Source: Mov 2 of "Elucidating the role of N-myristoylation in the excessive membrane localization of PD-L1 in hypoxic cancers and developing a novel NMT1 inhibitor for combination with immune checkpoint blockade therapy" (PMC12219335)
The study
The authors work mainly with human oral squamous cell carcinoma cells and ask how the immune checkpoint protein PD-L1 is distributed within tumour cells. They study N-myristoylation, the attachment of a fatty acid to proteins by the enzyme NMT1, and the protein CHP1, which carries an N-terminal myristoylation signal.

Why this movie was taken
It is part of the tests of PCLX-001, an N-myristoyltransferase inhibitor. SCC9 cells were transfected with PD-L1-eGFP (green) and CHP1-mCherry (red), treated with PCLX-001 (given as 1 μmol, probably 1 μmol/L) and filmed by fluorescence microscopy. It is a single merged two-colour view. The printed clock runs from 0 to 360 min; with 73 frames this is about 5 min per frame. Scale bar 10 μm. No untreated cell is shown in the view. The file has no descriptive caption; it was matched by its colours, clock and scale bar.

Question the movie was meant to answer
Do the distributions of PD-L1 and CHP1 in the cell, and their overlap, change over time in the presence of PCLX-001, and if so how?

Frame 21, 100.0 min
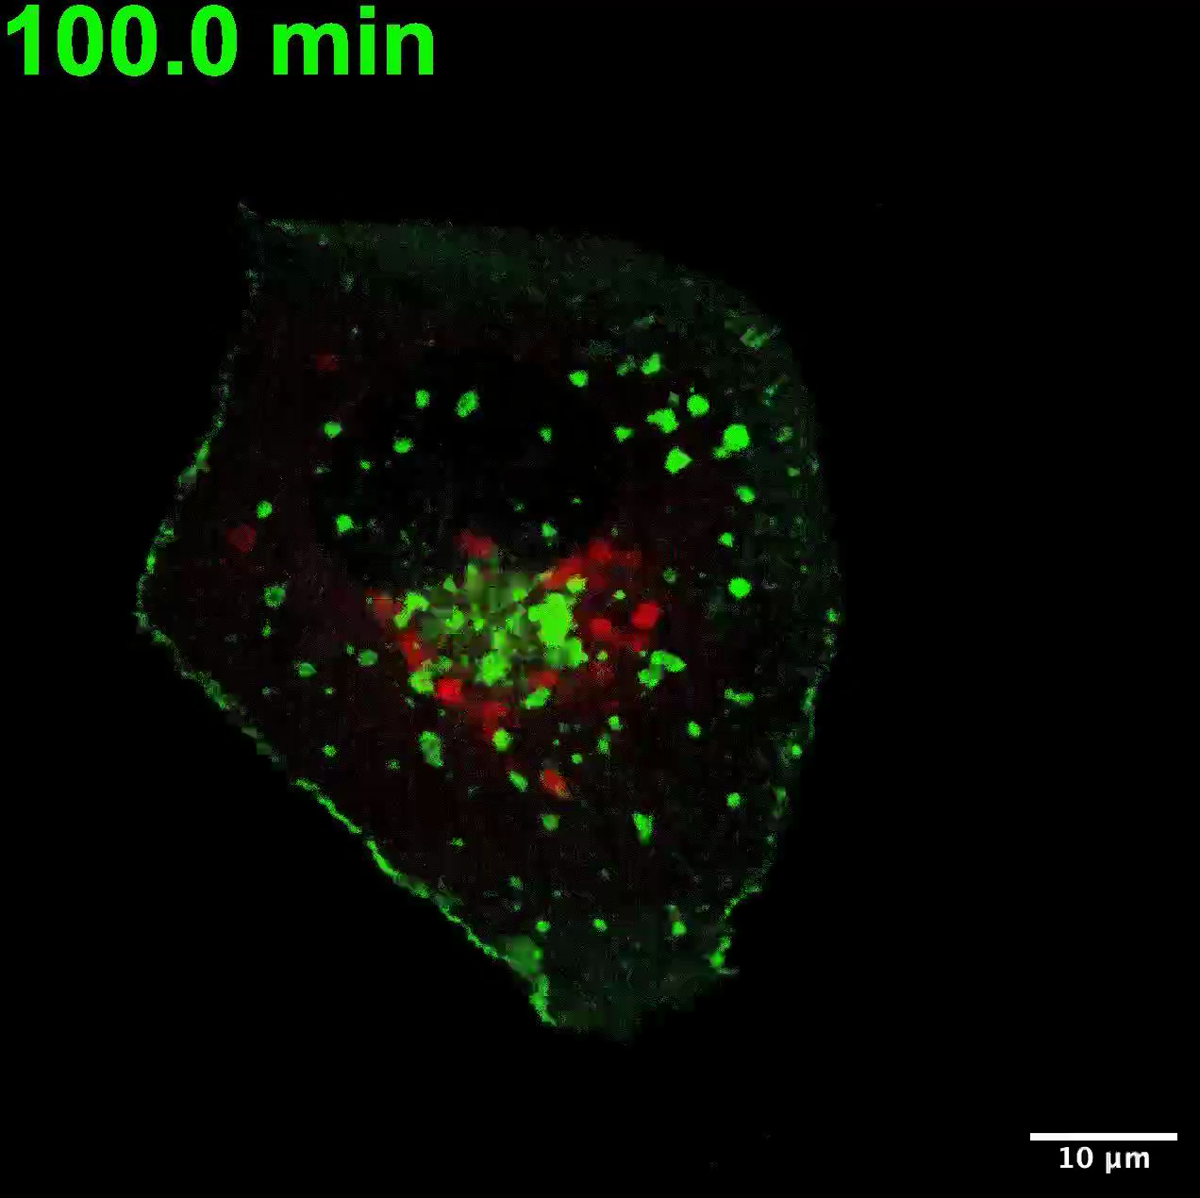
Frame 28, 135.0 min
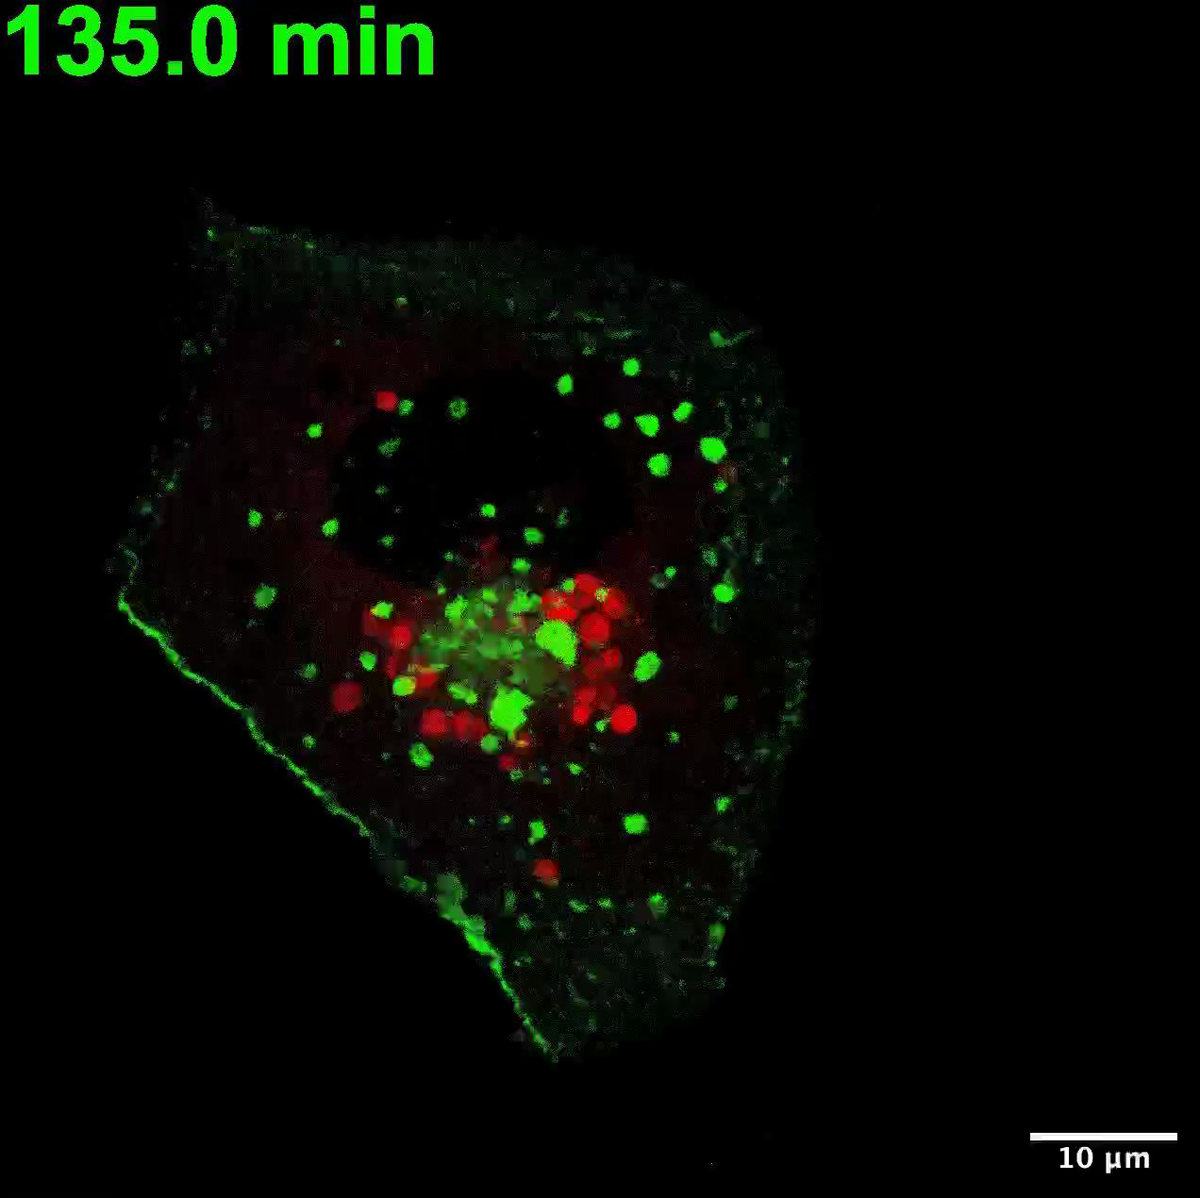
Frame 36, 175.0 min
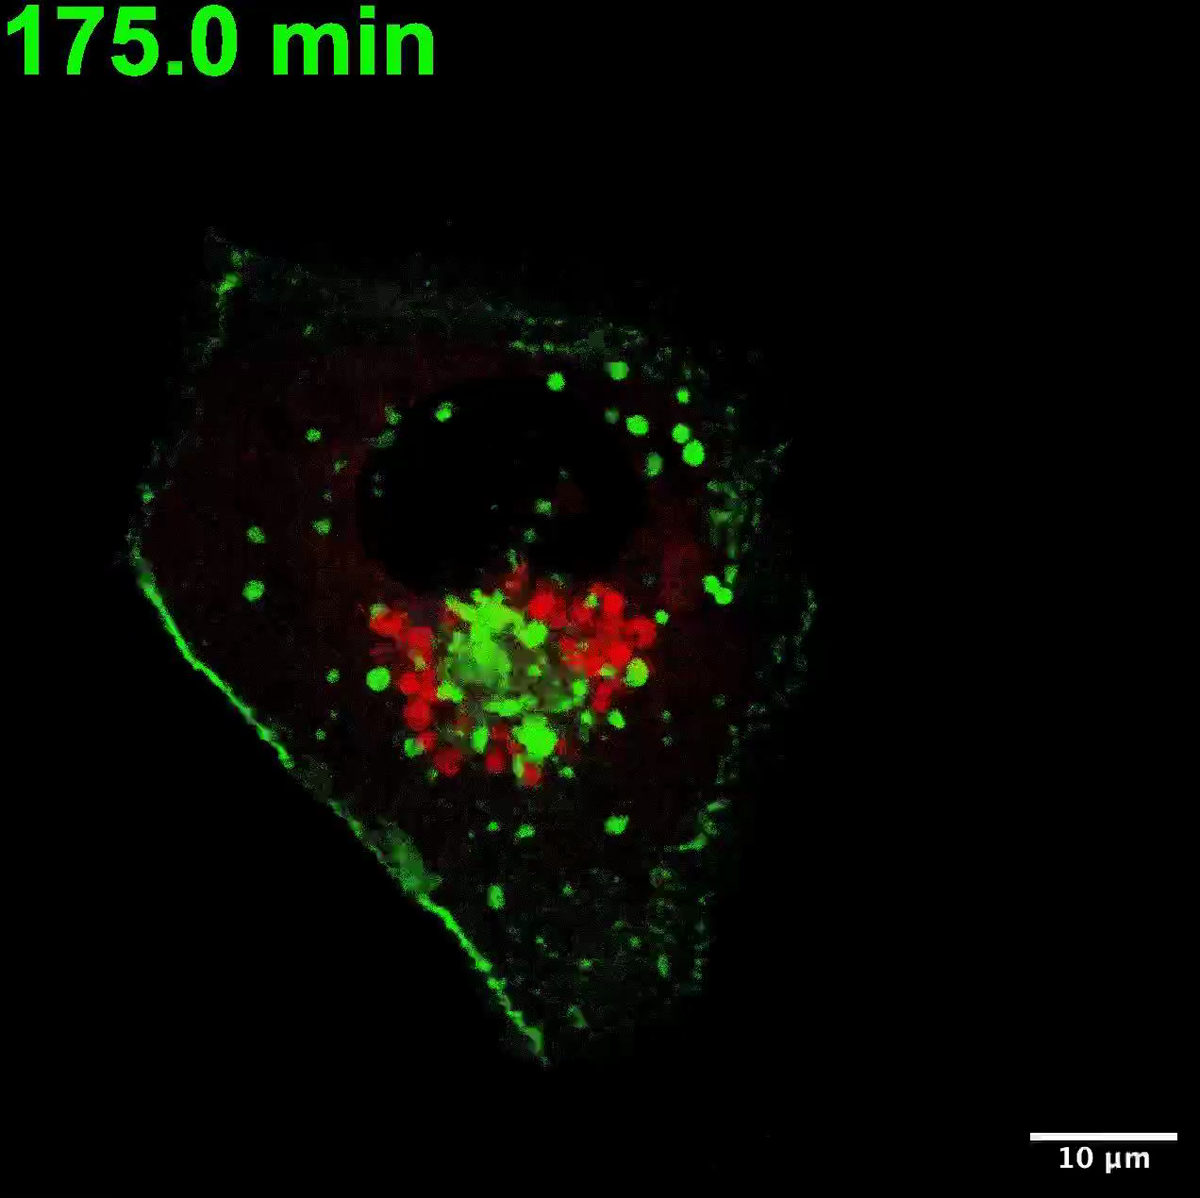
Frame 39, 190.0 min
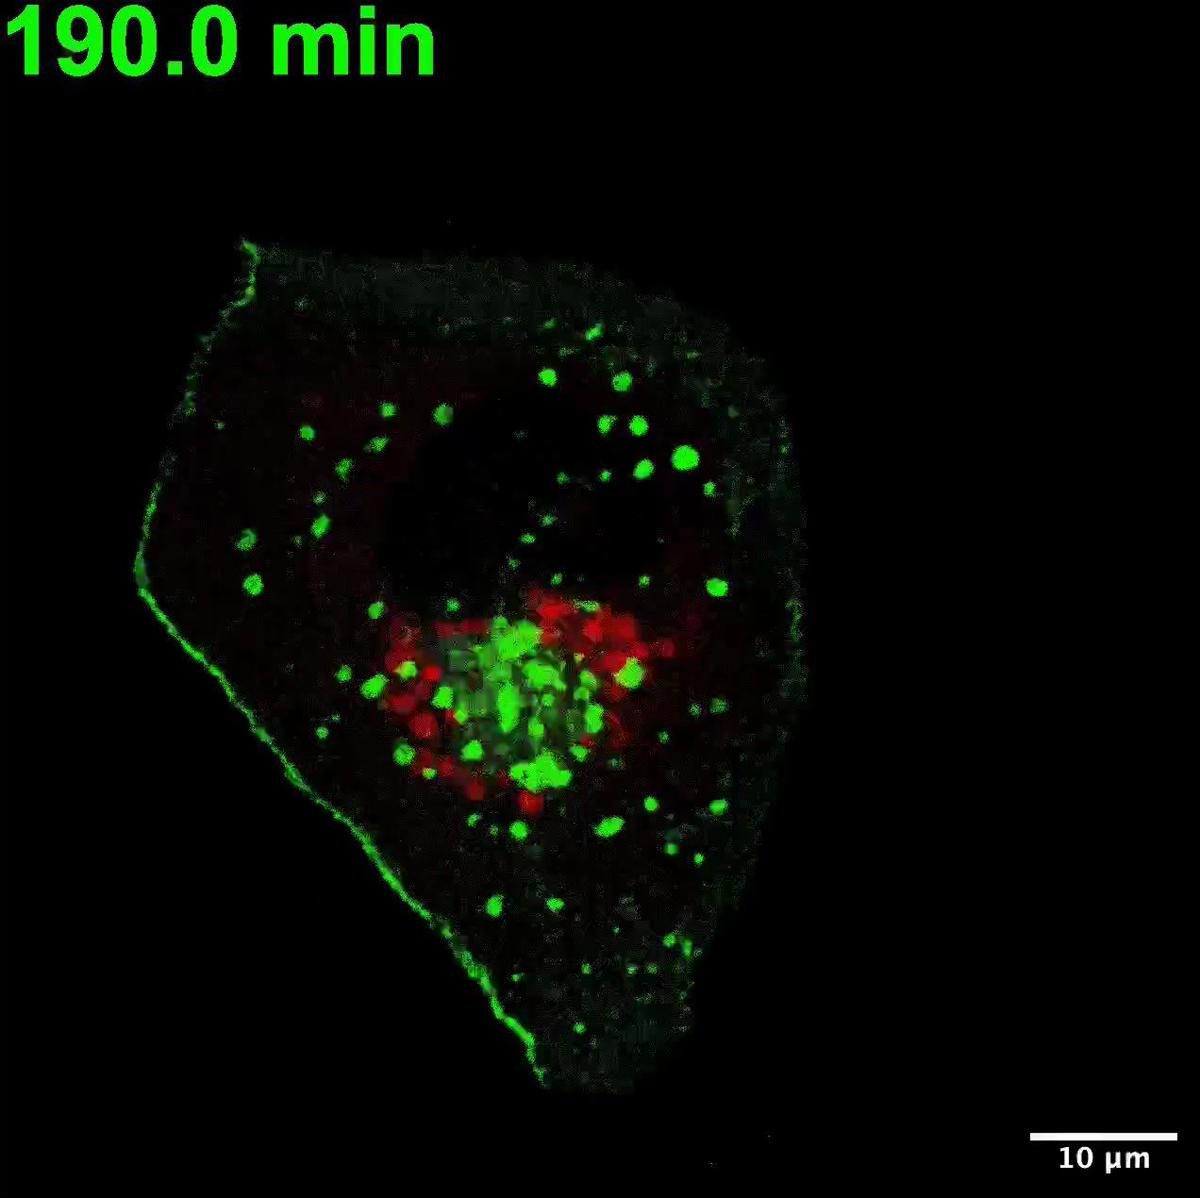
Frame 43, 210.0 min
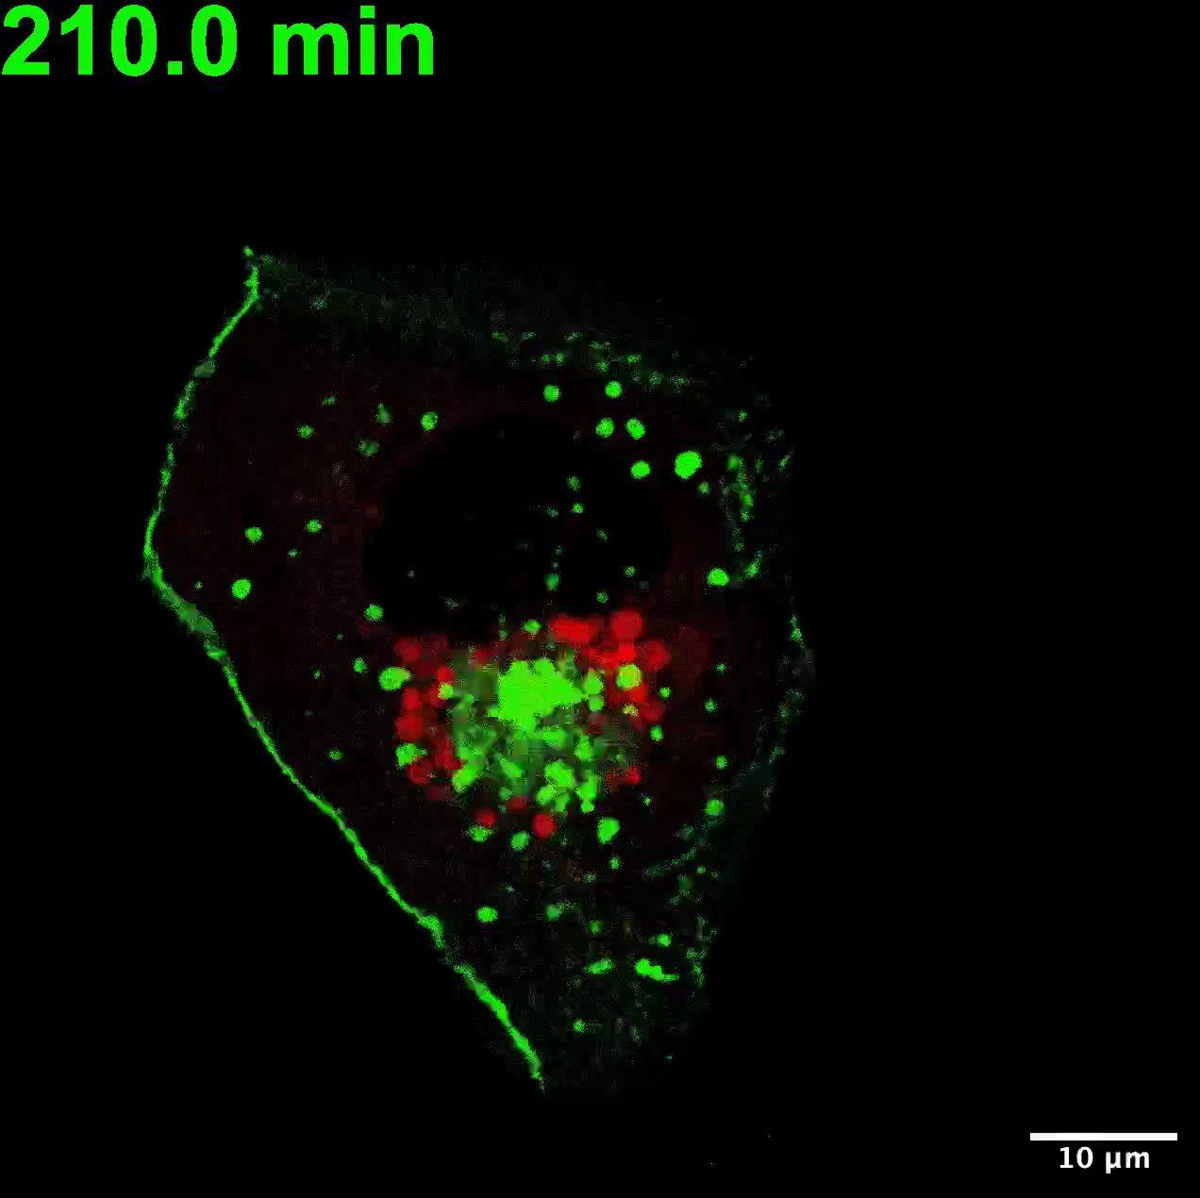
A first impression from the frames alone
Some large PD-L1 vesicles stay fixed in place for hours while the CHP1 collar and then the nucleus slide past them. Seen: the vesicle at the collar stays in nearly the same field position from about 100 to 360 min. It drifts roughly 2 µm before 150 min and well under 1 µm after about 170 min. It looks mixed while CHP1 bodies surround it (190-255 min). The collar then moves toward the taper and leaves it as pure PD-L1, and by about 295 min it lies inside the nuclear silhouette. A second vesicle does the same from about 230 min. These vesicles keep a constant constellation over the nucleus from 265 to 360 min. The notes treat them separately (a collar vesicle, and puncta above or below the nucleus) and miss that one becomes the other. Inference: they are held at the ventral or dorsal cortex or by stable adhesions, outside the microtubule-centred pool. This argues against an intranuclear or nuclear-envelope location for them, and it suggests their 'mixed' signal was superposition with passing CHP1 bodies.

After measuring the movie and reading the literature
PD-L1 vesicles stay put as nucleus passes
In one drug-treated cancer cell, a large PD-L1-containing vesicle stays within about 0.6 µm of one spot for three hours while CHP1 bodies and the nucleus, which moves about 12 µm, slide past it, and most other trackable PD-L1 spots also fail to follow the nucleus.

What is missing comes first: there is one cell, no z-stack, no organelle marker, no untreated control, and the only other supplied movie is a duplicate. Why the vesicles stay put, and whether the drug matters, cannot be tested.

During the movie the nucleus and the CHP1-ringed PD-L1 cluster beside it move toward the cell's taper. Vesicle A does not. It forms when three green spots come together at about 95-110 min and is visible in every later frame. From 180 to 360 min it stays within 0.62 µm of its mean position, with a net shift of 0.41 µm, while the nuclear centroid moves 11.8 µm. It enters the nuclear outline at about 290 min. Its earlier drift was shared by vesicles across the cell and by the outline.

This is not peculiar to A. Between 220 and 295 min, 10 of 10 green spots overlying the nucleus failed to move with it, as did 109 of 118 green track segments overall; none followed it closely. CHP1 bodies followed in part (median coupling 0.39; 3 of 18 above 0.7), so the test can see movement. Linking favours slow, isolated spots, so the counts apply to trackable spots only. The nuclear location is therefore apparent for these spots: they lie above or below the nucleus, not in it or attached to it, during that window.

Several details of the first reading are too strong. B wanders up to 1.9 µm. The constellation over the nucleus changes by about 0.7-1.3 µm. After about 295 min the nucleus is nearly still, so that hour is uninformative. Some large vesicles near the retracting top edge moved about 4 µm, against a universal hold by the substrate. General low mobility in a stiff cytoplasm is enough; adhesions or cortical tethers are possible but untested.

The mixed colour of A is probably overlap: its red/green ratio goes from 0.17 to 0.35 while CHP1 bodies surround it and back to 0.14. Frame-to-frame changes, however, did not correlate significantly with the surrounding red (rho 0.21), so brief CHP1 recruitment is not excluded.

The paper reports only falling PD-L1/CHP1 overlap. Fig. 6N contains the vesicles without comment, and no supplement shows this experiment. Immobile endosome clouds are known over minutes (PMC4930482), and nuclear capture is described for EphA2 endosomes (PMC8613289); the behaviour here differs from capture. What is left as new is a PD-L1 example in one cell, useful mainly as a caution against calling puncta nuclear, or colocalised, from single frames.

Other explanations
1. Specific tethering of A to cortex, adhesions or clathrin plaques (about 15%). For: 0.2-0.3 µm SD. Against: non-following is general (109 of 118), so no special anchor is required; B wanders 1.9 µm. Untested.

2. Passive trapping in a stiff actin, keratin or ER mesh. Part of the best explanation and not separable from it.

3. Capture on, or location inside, the nucleus (under 3% in frames 45-60, open after frame 60). Against: 0 of 10 spots over the nucleus move with it.

4. Different vesicles replacing one another (under 3% for A, about 10% for B before frame 38). Against, for A: every-frame crops.

5. Camera defect (under 2%): A forms by coalescence and the vesicles share the common drift. Material stuck to the glass under the cell (under 5%): not strictly excluded without z data.

6. Transient CHP1 recruitment to A (about 20%). For: core red/green doubles, and the frame-to-frame overlap test was not significant. Against: it returns to baseline when the collar leaves. Chroma blur in the video could contribute.

7. Alignment or stage artefact (under 5%). Methods mention alignment, but relative motion of A, nucleus and red bodies does not depend on it.

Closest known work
Nearest opened: PMC4930482 (passages read). RNF26 on the ER keeps a relatively immobile perinuclear vesicle cloud, with a mobile periphery, over about 5 min. Same: vesicle immobility is a known state. Differs: here PD-L1 vesicles hold position for hours while the nucleus and central cluster move.

PMC8613289 (passages read): EphA2 endosomes captured on the nuclear surface. Differs: these PD-L1 spots do not travel with the nucleus.

PMC9951344 (passages read): GFP-PD-L1 puncta colocalise with early, late and recycling endosome markers, and active Rab5 enlarges them. Same cargo; the passages do not address nuclear passage.

PMC7923692: opened, but only its header was returned, so not a test. PMC6125338 and PMC13703789: abstracts only.

Left as new: the PD-L1 case, in one cell. Eight searches found no such report.

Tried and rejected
Automatic linking swapped B before frame 38, and spot C was locked on the saturated pool before about frame 58; both stretches were discarded. The median over nine tracks spanning frames 37-61 (1.4 µm) includes a swapped track and pool or tail spots, so it was replaced by the coupling test. 'Constant constellation' as proof of substrate anchoring was rejected because the nucleus is still after frame 60. First differences of A's red signal against the ring gave no significant correlation. A dims from about 50 to 21-26 units near frames 60-61 while the whole image also fades, so no depth was inferred. The duplicate movie was rejected as a repeat.

